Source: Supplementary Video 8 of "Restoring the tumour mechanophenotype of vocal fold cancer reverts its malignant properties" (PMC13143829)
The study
The authors compare patient-derived vocal fold cancer cell lines from an early (T1, mobile vocal fold) and an advanced (T3, immobile vocal fold) tumour, and ask how the surrounding matrix and mechanical forces affect their behaviour.

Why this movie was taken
It is one of a set in which T1 or T3 cells are grown on substrates of different stiffness (0.5 kPa or 50 kPa hydrogels, or plastic) with different coatings. Here T3 cells (UT-SCC-103), seeded as single cells (about 5,000 per square cm in the methods), are on a very soft 0.5 kPa hydrogel coated with Matrigel (mainly laminin and collagen IV). No drug treatment or fluorescent marker is mentioned; this is a single-panel, greyscale, transmitted-light view. Incucyte ZOOM, ×10, one image every 2 h for 116 h (the methods give 96 h); medium changed every second day. No clock or scale bar is visible. The thin curved lines in the background are not identified by the paper.

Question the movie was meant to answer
How do T3 cells spread and proliferate over several days on a soft, Matrigel-coated substrate?

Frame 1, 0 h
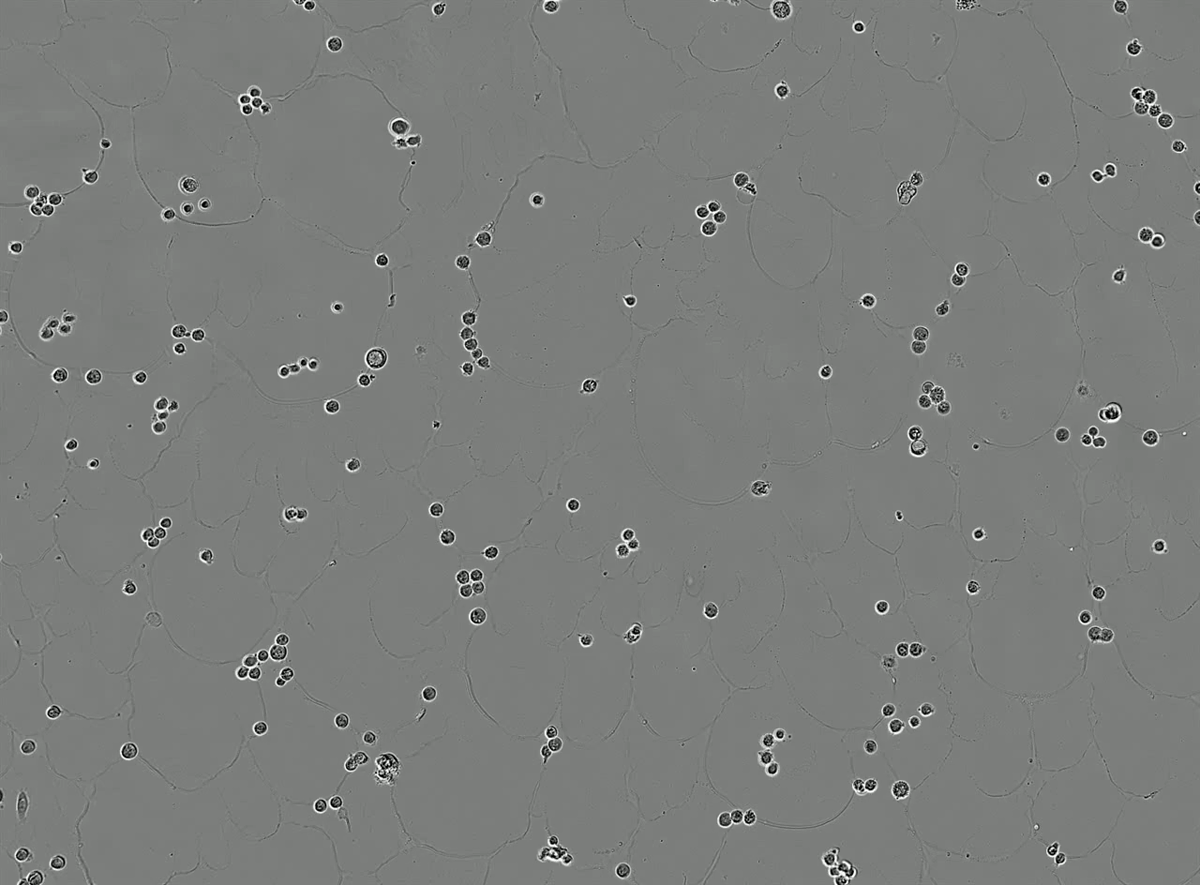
These are T3 vocal fold carcinoma cells, epithelial tumour cells that have just been placed on a basement membrane-like surface over a very soft gel. In other epithelial cells, integrins such as α3β1 and α6β4 bind laminin, and α1β1 and α2β1 bind collagen IV. Actin polymerisation then pushes the cell edge outward while myosin pulls on the new adhesions. A stiff substrate resists that pull and strengthens adhesions, whereas a 0.5 kPa gel yields, which often limits spreading and growth. The experiment asks whether Matrigel ligands let these advanced-tumour cells spread and proliferate despite the softness.

For now the cells have barely engaged the surface. Nearly all are round, with the bright rims of thick, unflattened cells, and almost none shows a lamella; one elongated cell near the edge of the field is a rare exception. Many sit alone, but others already touch in groups of two to about six, probably from incomplete dissociation or settling together, since there has been little time to divide. A few ragged, granular clumps may be dying cells. Several cells lie along the thin curved lines, which could be creases in the gel or coating, perhaps places where cells settle or catch.

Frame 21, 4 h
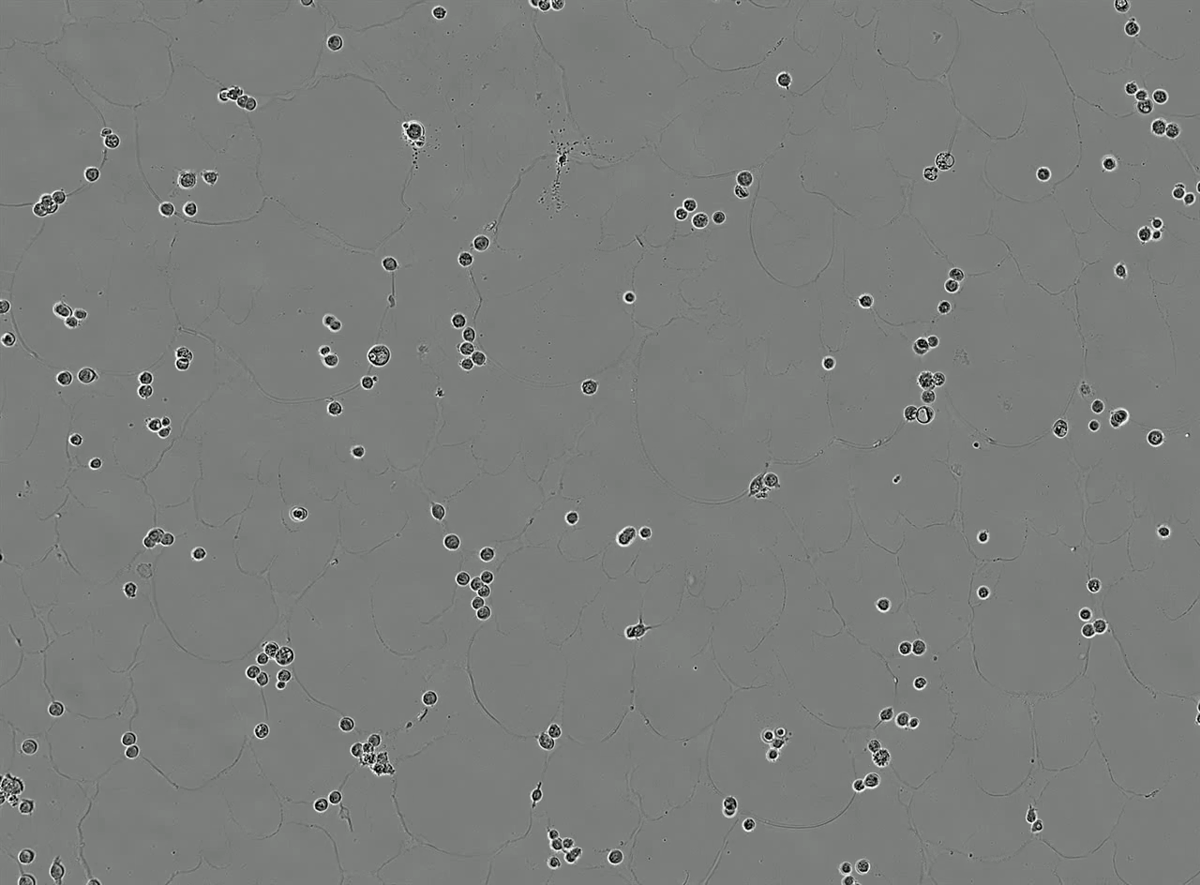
The T3 cells are still in the search phase of adhesion: they shift and regroup but almost none spreads. Nearly all remain round, and many have moved by a cell diameter or more. A row of four and a lone neighbour, for example, have re-sorted into two pairs. Weak contacts with the coating probably leave cells free to drift or crawl and to stick to one another when they meet, probably through cadherins, though fluid movement could also carry them.

A few cells now show first signs of polarity. Some are teardrop or spindle shaped, often along the curved lines, and one has thin spikes, as expected if actin is pushing out from early integrin contacts.

One large, isolated cell was single at 2 h and is now two smaller touching cells, probably a division by a cell already committed to mitosis. Elsewhere, a cell present at 2 h is gone and a shrunken body amid scattered granules lies nearby, probably its remains.

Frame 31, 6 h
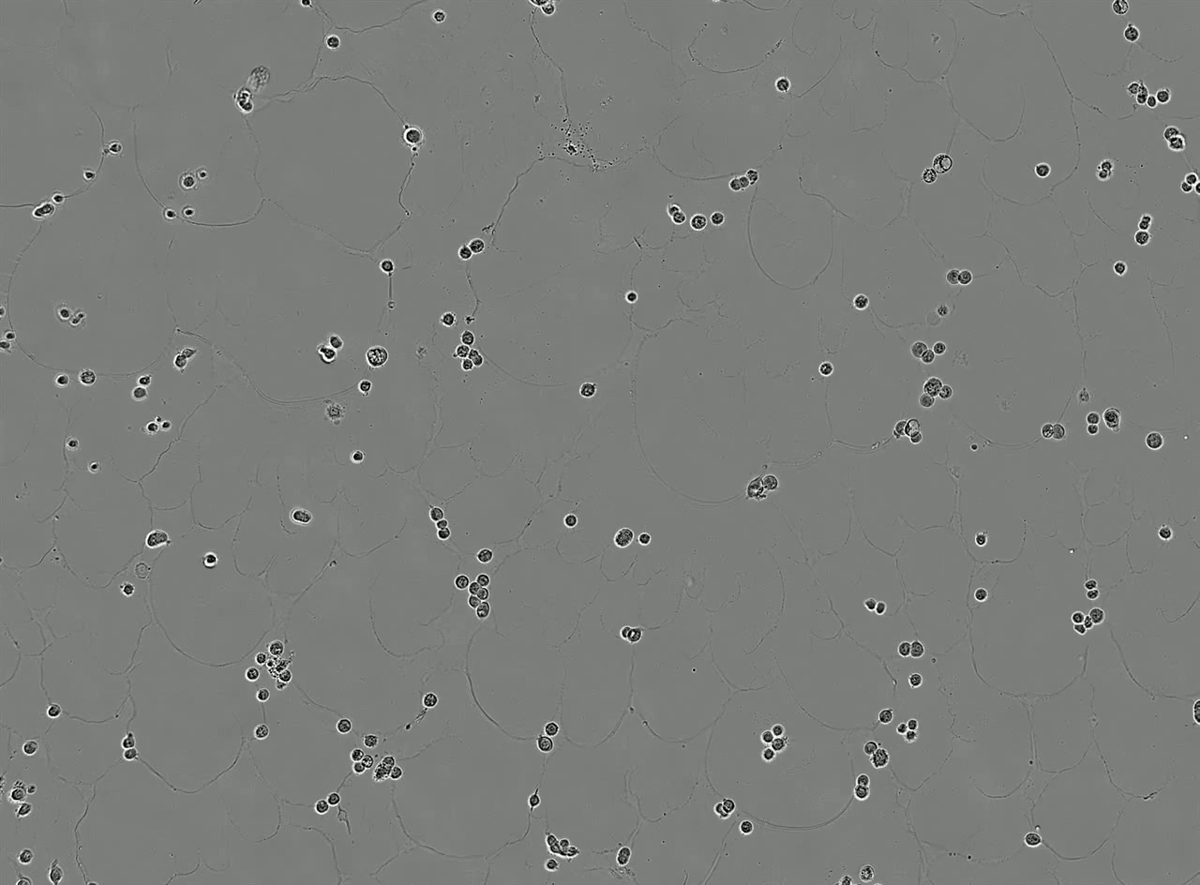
The T3 cells are still more strongly drawn to one another than to the gel, and some groups are starting to compact. A loose trio beside the curved lines has become one smooth oval body with its cell boundaries largely hidden, and a two-lobed pair near the centre has rounded into a single mass. Cadherin contacts tightened by cortical actomyosin would do this, probably helped by a substrate too soft to anchor much opposing traction.

Most early polarity has not held: the spiky cell is now a rounded pair, so its protrusions probably never matured into stable adhesions. An exception is a small spindle low in the field, which keeps a point at each end along a curved line, as it did at 2 and 4 h, so some anchorage there is plausible. Almost no cell shows a lamella.

Death continues. A large cell in one cluster has given way to granular, bleb-like fragments, and at least two formerly smooth, round cells are now ragged, low-contrast remnants. Apoptosis from poor anchorage (anoikis) or damage during dissociation could explain this. The apparent shrinkage of cells toward one side is probably a focus difference.

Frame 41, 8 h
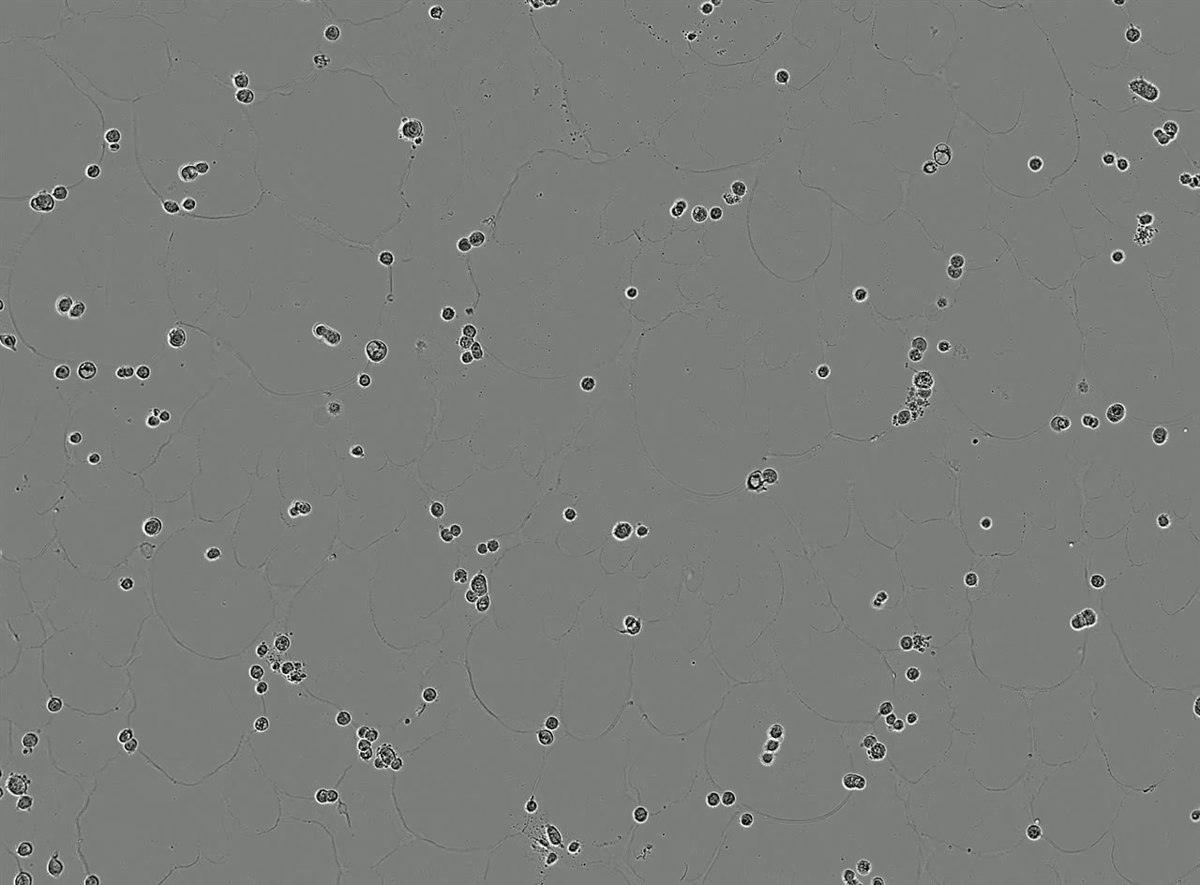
The T3 cells continue to favour cell-cell contacts over spreading, and compaction is becoming more complete. A loose cluster near the upper right has pulled into one elongated, smooth-edged mass, and a pair beside a curved line is now a single round body with a nested inner outline. Cadherin junctions tightened by actomyosin would explain this. The nested outline could be one cell overlying another, or entosis, in which a poorly anchored epithelial cell pushes into its neighbour. Not every contact is settled: one smooth oval body now shows three separate lobes.

At least one cell still divides. An isolated cell left of centre, single from 0 to 6 h, is now two smaller touching cells with no likely newcomer nearby, probably a cell already committed to mitosis when plated.

Death is also more widespread. Cells in at least three groups on the right have broken into bead-like fragments beside intact neighbours, and granules surround a disrupted cluster low in the field. This fits apoptosis, though the cause remains unproven. Cells on the left regained normal apparent size, supporting the earlier focus explanation rather than real shrinkage. No clear lamellae have formed.

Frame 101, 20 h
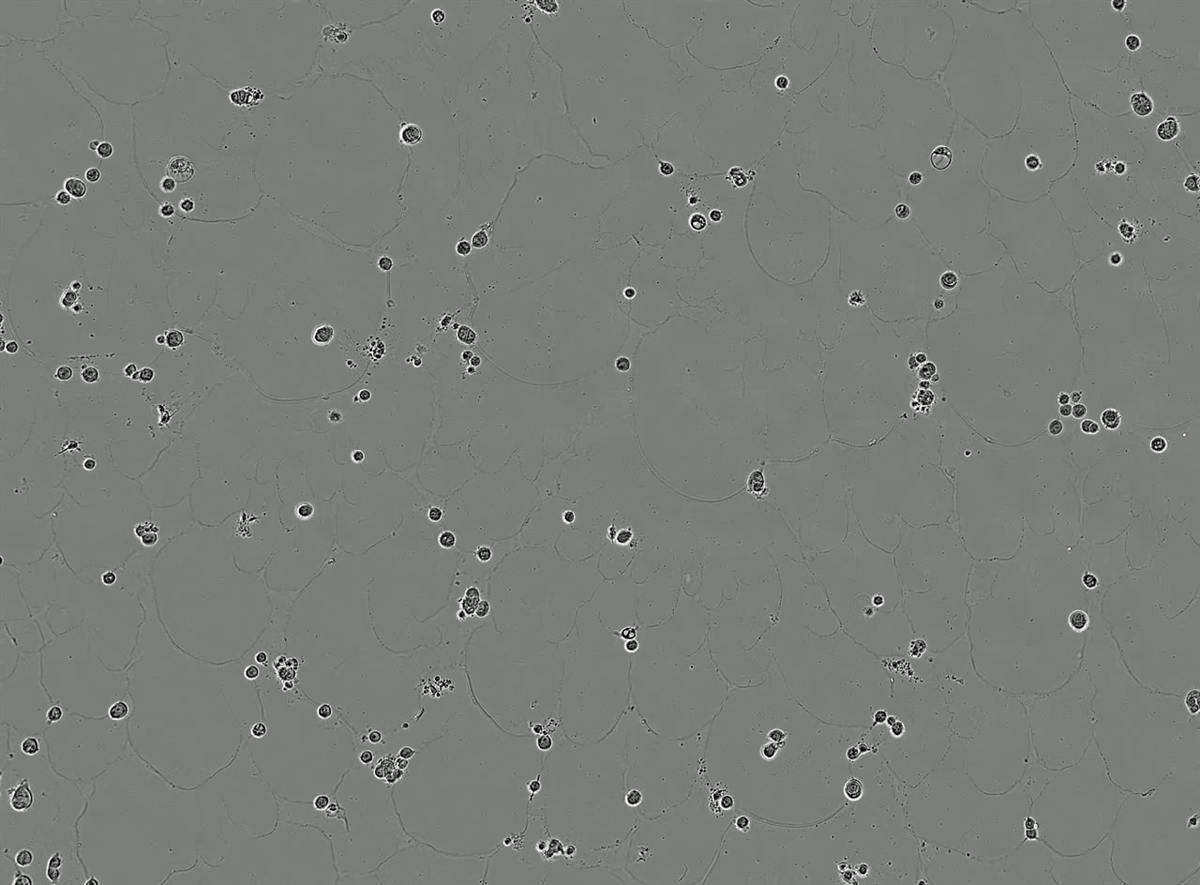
The T3 population is splitting between survivors that pull into compact, spheroid-like aggregates and cells that die, and still essentially no cell spreads. A three-lobed cluster beside a curved line on the right becomes bilobed, then oval, and by about 16 h a smooth sphere, which it remains. This steady rounding over hours is what cadherin contacts tightened by cortical actomyosin should produce. A trio near the upper right has done the same.

Probable daughter cells also close up again: the pair that appeared left of centre by 8 h is one smooth body by 18 h, as is the lower-left pair from 4 h. An isolated upper-right cell is two touching lobes at 12 h, like a late division, but one round body by 14 h. Daughters may overlap, or cleavage may have failed, so a single outline can hide two cells.

Death now reaches cells with no neighbours. One isolated cell on the right is smooth at 10 h, ragged at 12 h and scattered granules by 14 h, while a large cell left of centre breaks up between 12 and 14 h. This resembles apoptosis and would fit anoikis, but death within some clusters shows that cell contact is not fully protective.

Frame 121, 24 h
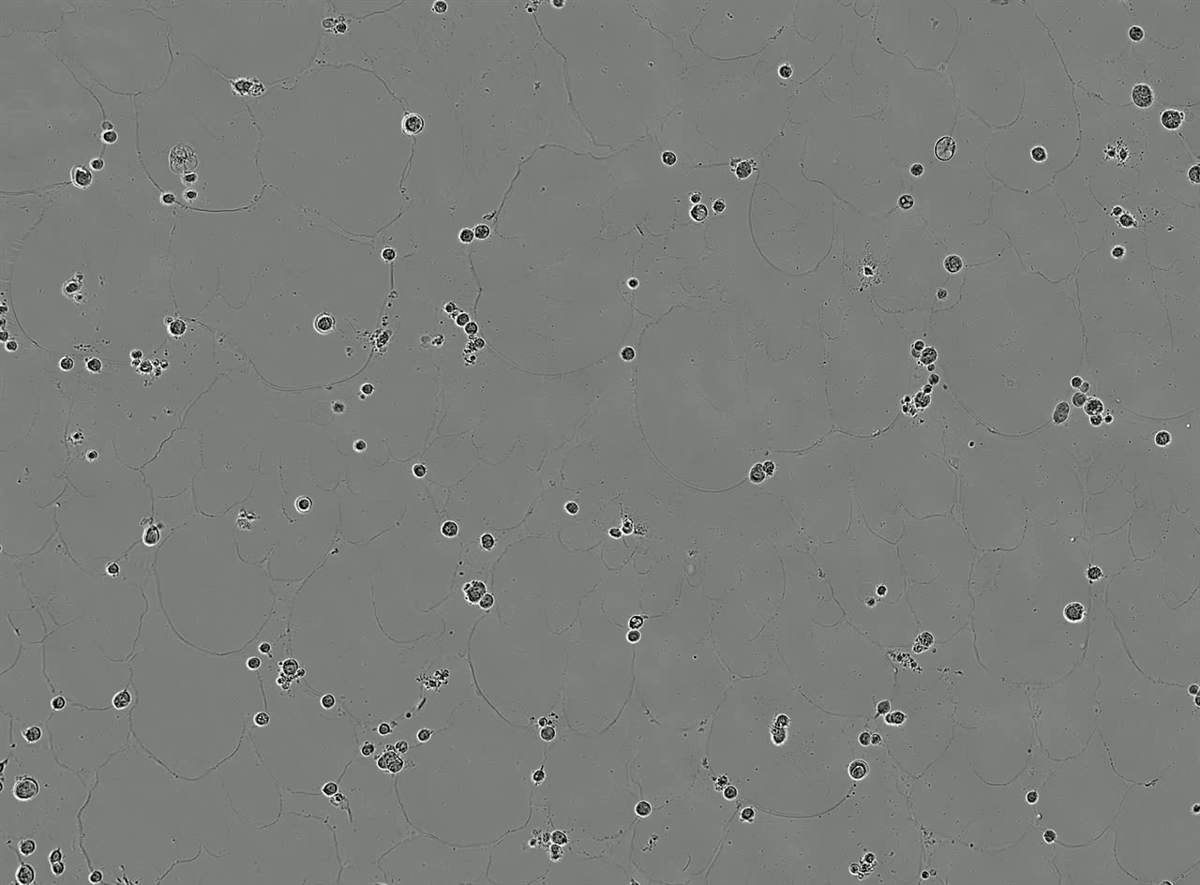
The T3 cells keep rearranging their contacts with little foothold on the gel, and cells leave groups as well as join them. On the right, a large cell beside a loose group has closed in on it, while cells at the opposite edge now form a smooth oval body, consistent with cadherin adhesion plus cortical tension. In the upper left, a small cell is no longer distinct from its larger neighbour; overlap, fusion or entosis are all possible.

Lower right, a touching pair separates over 4 h, and as it does one member flattens at 22 h: it is broad and thin-rimmed, with corners drawn out along the curved lines. It is round again by 24 h, so its adhesions along the lines probably formed but did not last.

A ragged, probably dying body left of centre travels about two diameters and ends up against a small cluster by 24 h. Movement toward a group therefore need not mean active crawling; neighbours may be pulling, or fluid may carry it.

Death continues, with a damaged pair at upper right reduced to granules. One large body near the centre opens into a chain of smaller cells; it had formed by compaction, so an aggregate loosening is likelier than division.

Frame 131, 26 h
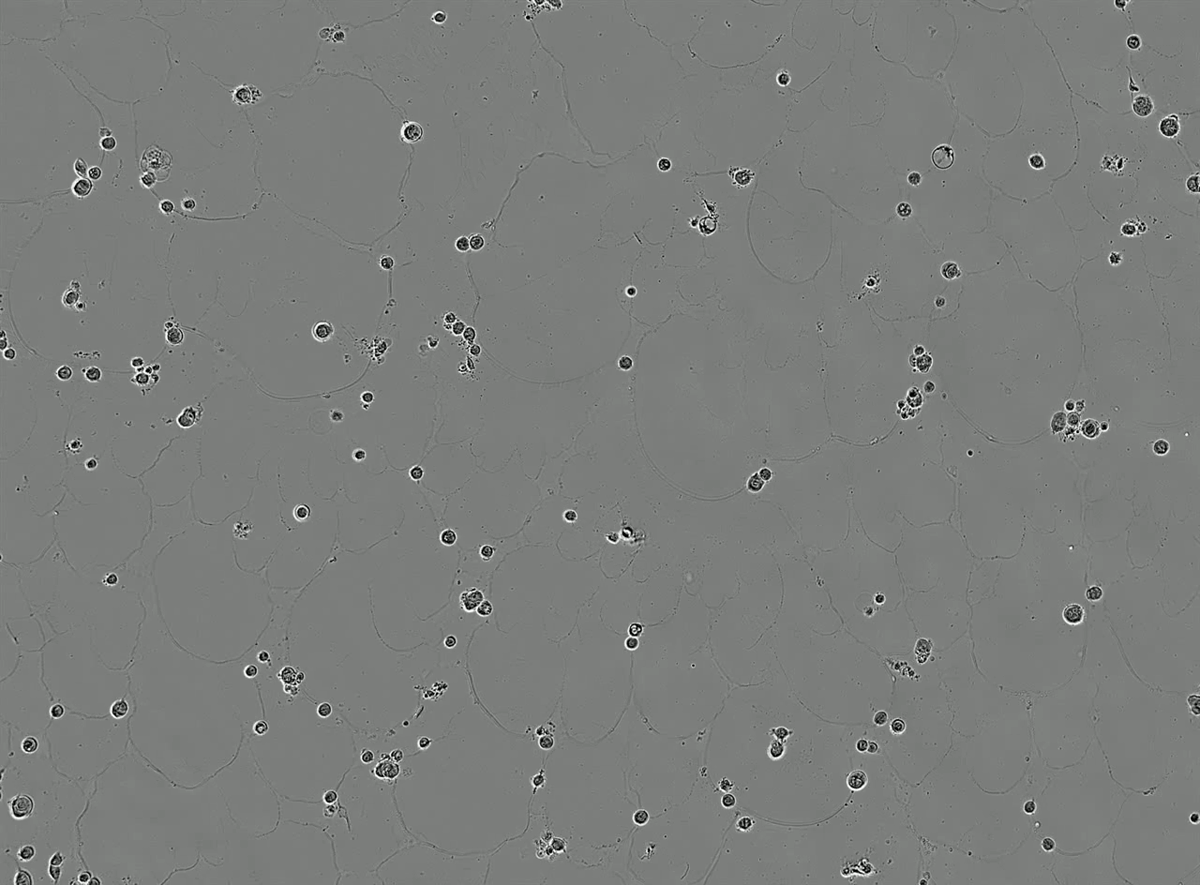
The T3 cells keep tightening their contacts with one another without spreading, while death catches up inside the same groups. In the right-hand cluster, the oval body that stood slightly apart now touches its neighbours, yet granular fragments have appeared beneath them where an intact cell had been. Contraction through cadherin junctions and apoptosis probably proceed side by side.

Lower right, a lopsided pair has become one round body with a ring inside. That suits entosis, although one cell lying over the other would look alike. Its teardrop-shaped neighbour has rounded up, another protrusion that did not last.

A lone smooth cell at the upper right has turned ragged, as in apoptosis. A large vacuolated body nearby keeps the pale, thin-rimmed form it has had since about 8 h and is only slightly wider than at 24 h. Such slow enlargement suggests a degenerating cell or membrane sac taking up water behind a still intact rim. On the left, a ragged compact group vanishes from its curved line while a similar body appears several diameters away; if they are the same, it was probably barely attached. No clear division is visible.

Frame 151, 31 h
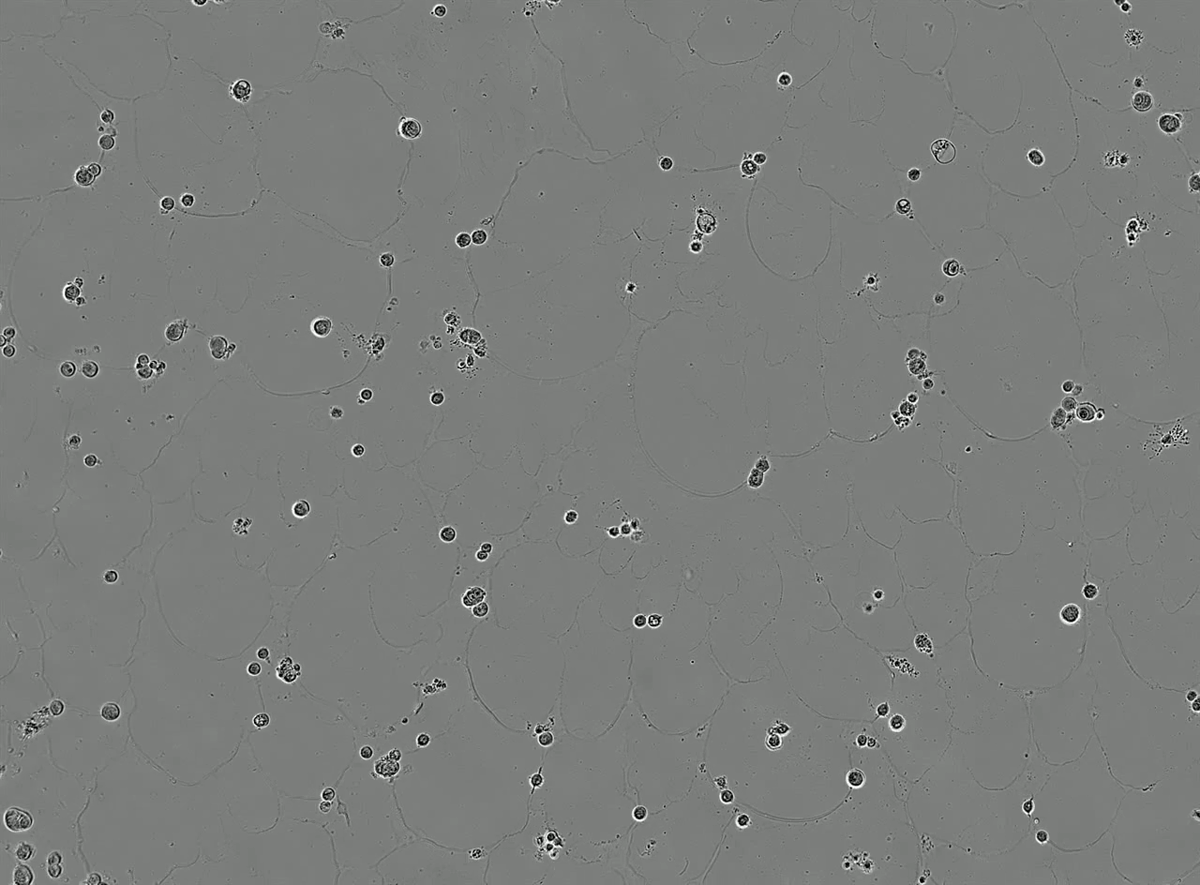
Death now removes T3 cells that looked healthy hours before, and no convincing division replaces them. An isolated cell right of the main right-hand cluster is smooth until 28 h, then a wide spray of granules by 31 h, while one near the upper right corner breaks into bleb-like beads. At lower left a cell fragments against an unharmed neighbour, so death is striking cells one by one. This looks like apoptosis, probably from poor anchorage, though the wide spray could include lysis. The pale swollen body noted earlier is still intact, so it has not ruptured.

Survivors keep pulling together and apart: in an upper-left trio one cell leaves by 28 h while the other two compact into one lobed body, and a chain left of centre merges partly. A pair near the centre separates by 28 h and touches again by 31 h.

One body left of centre opens into two smaller touching cells, but it is the pair that appeared by 8 h and closed up by 18 h, so its cells are separating again rather than dividing. A teardrop cell on a curved line keeps its point from 28 to 31 h, but no lamella forms.

